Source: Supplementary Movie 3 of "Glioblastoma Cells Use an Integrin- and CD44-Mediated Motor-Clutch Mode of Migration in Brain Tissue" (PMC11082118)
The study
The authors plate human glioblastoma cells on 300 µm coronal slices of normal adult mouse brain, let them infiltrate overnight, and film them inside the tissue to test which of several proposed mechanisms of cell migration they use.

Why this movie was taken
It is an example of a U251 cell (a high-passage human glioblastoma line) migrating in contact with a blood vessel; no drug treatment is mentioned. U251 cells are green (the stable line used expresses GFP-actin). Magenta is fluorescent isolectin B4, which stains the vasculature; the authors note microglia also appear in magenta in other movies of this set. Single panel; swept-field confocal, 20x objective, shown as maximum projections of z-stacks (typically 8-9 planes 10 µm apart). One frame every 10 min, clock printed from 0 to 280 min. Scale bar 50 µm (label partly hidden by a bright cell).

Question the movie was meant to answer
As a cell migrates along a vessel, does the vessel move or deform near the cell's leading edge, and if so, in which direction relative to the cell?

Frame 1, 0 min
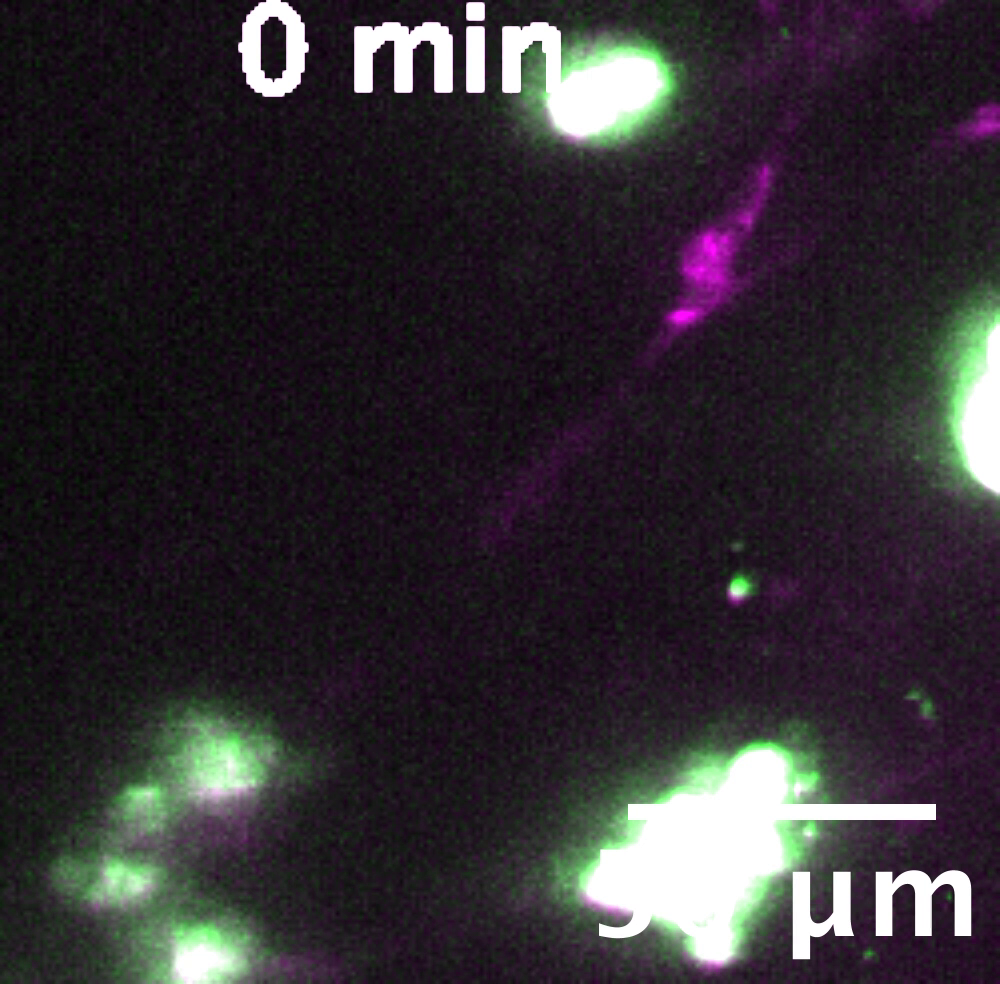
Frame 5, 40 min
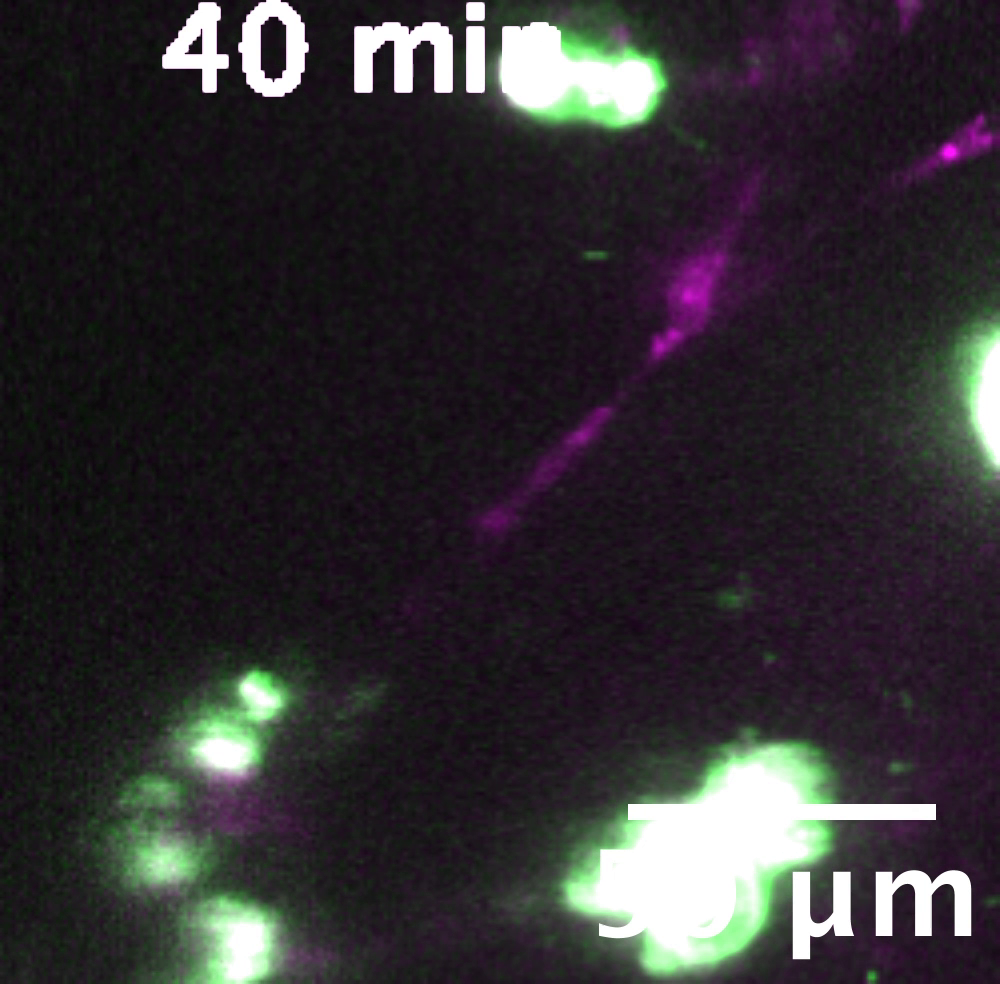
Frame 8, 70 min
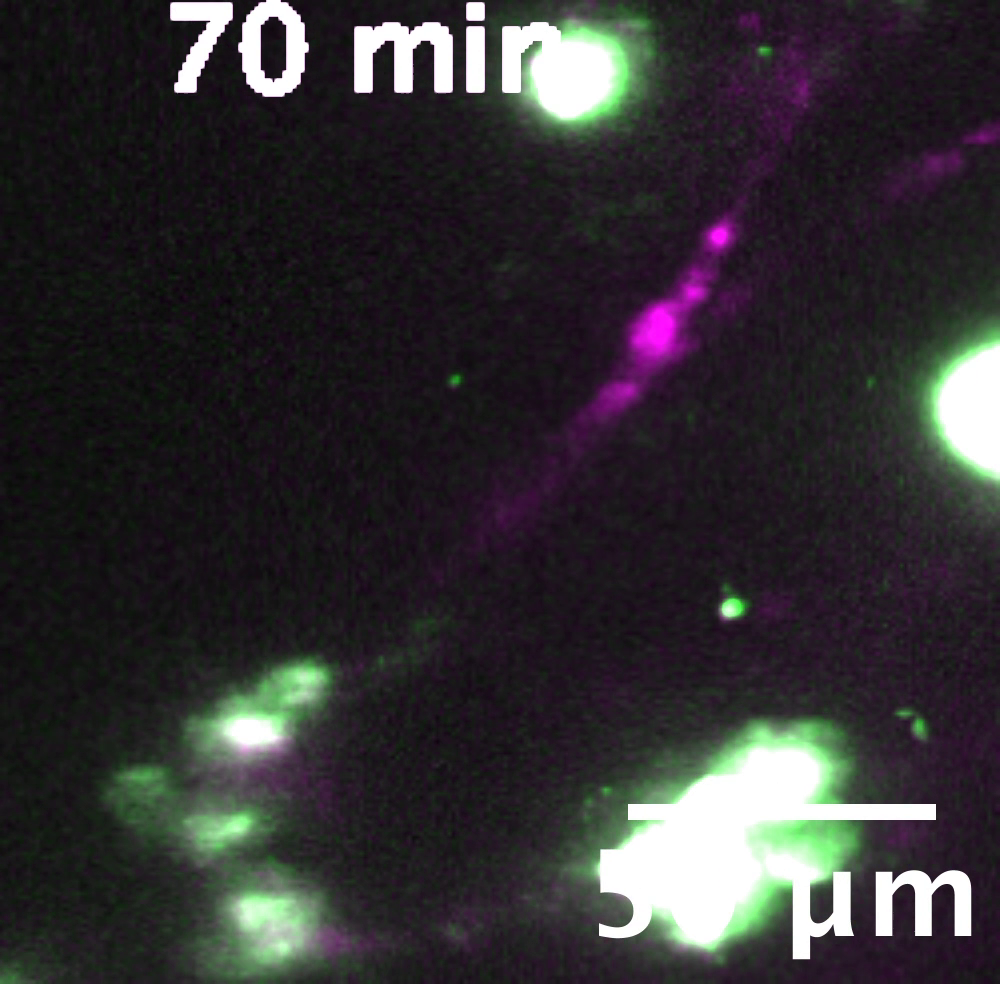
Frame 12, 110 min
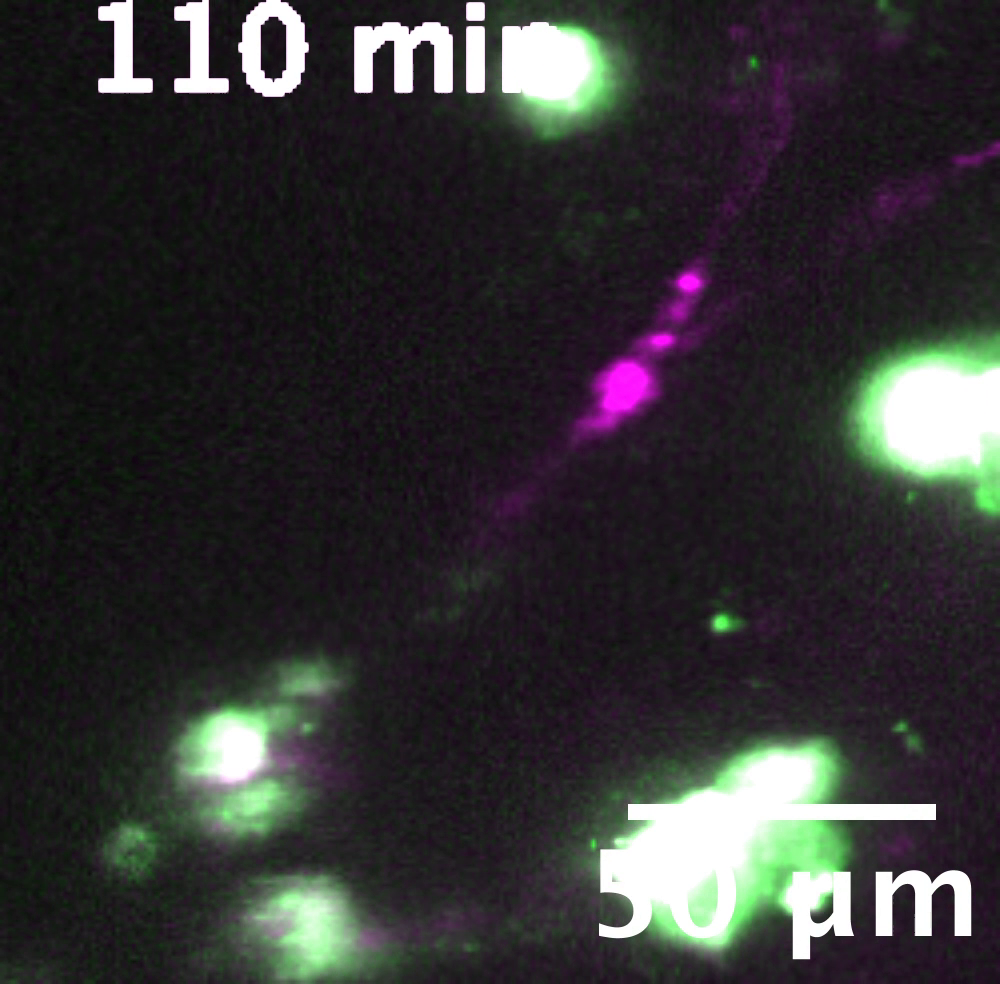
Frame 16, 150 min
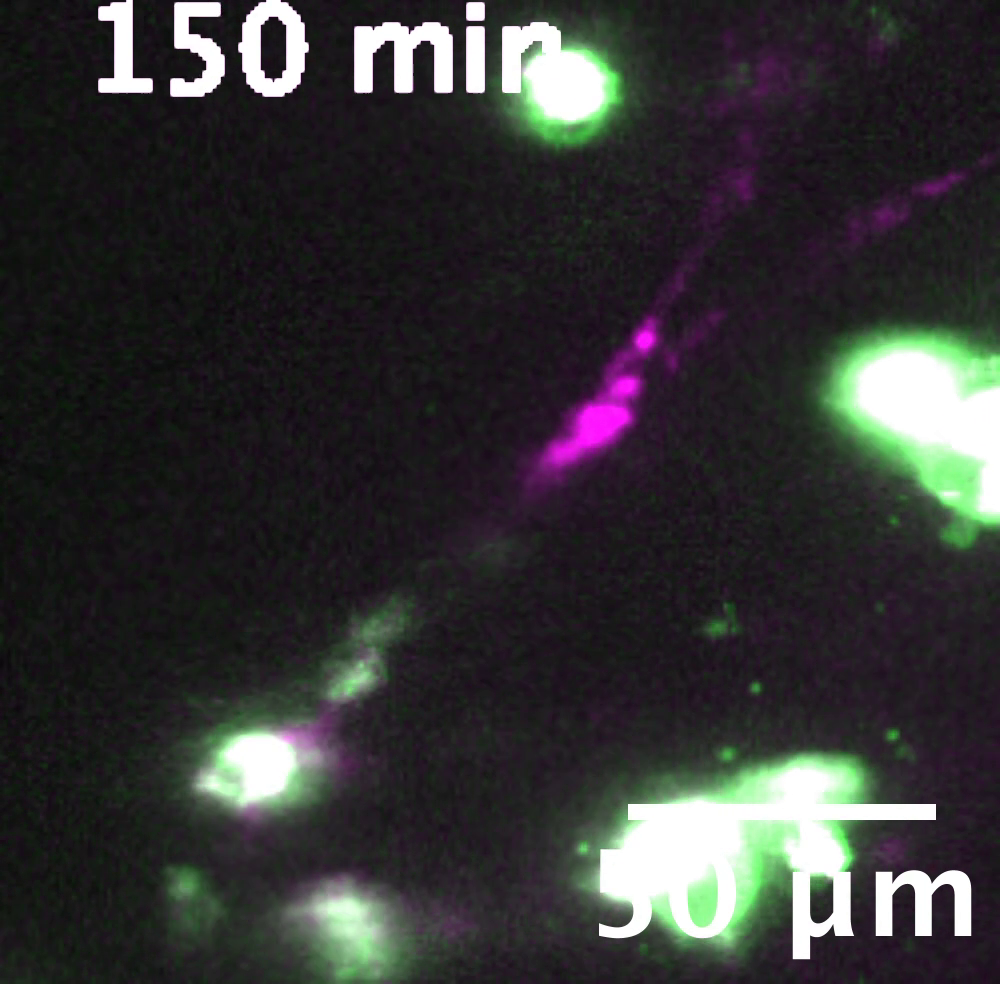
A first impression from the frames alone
Vessel-associated swelling travels tens of micrometres toward the tumour cells and never clearly away, mostly before the GFP-actin lobe arrives. Seen: the swelling moves roughly 35 µm down the vessel axis toward the GFP-actin cells, while nearby debris moves about 6-10 µm. Most of this happens while only a faint GFP-actin wisp lies near the vessel end. Established: adhesion-based traction should draw a compliant vessel toward the cell, and a protrusive push should displace it away. Inference: a thin leading process may load the vessel before the lobe moves. A microglia crawling on the wall or regional slice strain would also fit. The faint lower segment shortens instead of translating, which simple pulling does not explain.

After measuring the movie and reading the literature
Vessel swelling nears tumour cell before its arrival
In one brain-slice movie a swelling on a blood vessel slides about 30 µm toward a human glioblastoma cell before the bright cell front reaches it, as the source paper already plots, but the vessel piece nearest the cell hardly moves, so simple pulling does not fully explain it.

Tests that decide the cause cannot be run here: no endothelial or microglial reporter, no cutting or myosin inhibition of this cell, no z-stacks. One test that could be run, movement of the vessel nearest the cell, came out against a simple pull.

What is seen, in one swelling in one movie: it moves 36-37 µm toward the tumour cell by 160 min by two trackers, then stops. Debris drifts 7-8 µm along the same axis, leaving about 28 µm, at about 2.6 nm/s. Steps at frames 1-2 and 7-8 are partly focus changes; the steady movement over frames 10-17 is not. A faint GFP-actin wisp advances along the line from the start, but the bright lobe reaches the swelling only at 160-180 min, when movement is complete. For the first hour the visible wisp falls short of the visible vessel, about 24 µm at frame 6, so early contact is inferred.

Upstream, a separate right-hand branch slides about 21 µm the same way, which speaks for a moving network, though matching along a line is imprecise. Downstream, the segment nearest the cell moves 2-4 µm up to frame 15, less than debris, and its far end finishes at -3 µm. A pull on the vessel end should move that part first. Either a thin process grips the swelling itself, or the vessel gathers or contracts, or an isolectin-positive cell moves along it. This segment is dim and partly overlapped by green.

Movie 1 gives the cleanest repeat of the early movement: a Y junction moves 39 µm toward a GBM44 cell by frame 18, with distant cells at +3 and -4 µm and another vessel at -5 µm. There the whole visible vessel moves, so pulling fits better than in the main movie. That makes 1 of 4 opened movies; Movie 2 is suggestive, Movie 4 untestable, Movie 5 no control.

The paper owns the main result: Fig. 1D and 1H appear to show this event, with the magenta line sloping toward the cell before the green front arrives. Liu 2019 reported the pull in U251, and a 2014 paper reported thin GFP-actin protrusions bending vessels. Left over is the mismatch between swelling and near segment in one movie. Thin-process traction remains the best explanation, at about 50%.

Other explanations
1) Isolectin-positive microglia or perivascular cell translocating toward the tumour cell along a stationary leading process: about 23%. For: near segment stays still while the body advances; beaded, forked body; movement before visible contact; microglia are magenta in this set. Against: the separate right-hand branch slides about 21 µm. It cannot explain the Movie 1 junction. 2) Contraction or retraction of the vessel itself (endothelial or pericyte), perhaps tumour-triggered: about 17%. For: near end still, upstream parts converge. Against: strong net transport toward the cell. 3) Regional slice strain: about 7%. For: drift has the same direction and is non-rigid. Against: debris 7-8 versus 36 µm. 4) Focus change: about 3%; explains steps at frames 1-2 and 7-8, not frames 10-17. 5) Protrusive push on the swelling: not supported; it moves toward the cell.

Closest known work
PMC11082118 (source, opened): same movie, same movement, plotted; does not discuss lead time or the near segment. PMC6818150 (Liu 2019, opened): U251 cells pull vessels in mouse brain slices, 6 of 8 cells, mean 4.2 nm/s; 2 of 8 push. PMC4102477 (PLoS One 2014, opened): GFP-actin glioblastoma cells in slices bend vessels with thin beaded protrusions 7-30 µm long, about 10 µm gap between actin signal and lumen; also reports altered pericyte contractility. Left as new: only the within-vessel difference (swelling moves, nearest segment does not) in one movie, with unsettled cause.

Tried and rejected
First debris track jumped onto the large cell, replaced by linked maxima. Phase correlation failed on a library error, replaced by block matching. Second-vessel height tracking failed late. Lower-end thresholds unstable. Movie 5 nearest-neighbour tracks (11 of 36, net 6.6-44 µm) hopped between blobs and give no null. In Movie 1 the first distant-cell track reached 28 µm by frame 22, so that cell is not a fixed landmark late on; up to frame 18, along the cell axis, it moved +3 µm. Searches for long-range pulling ahead of the cell body found nothing closer.

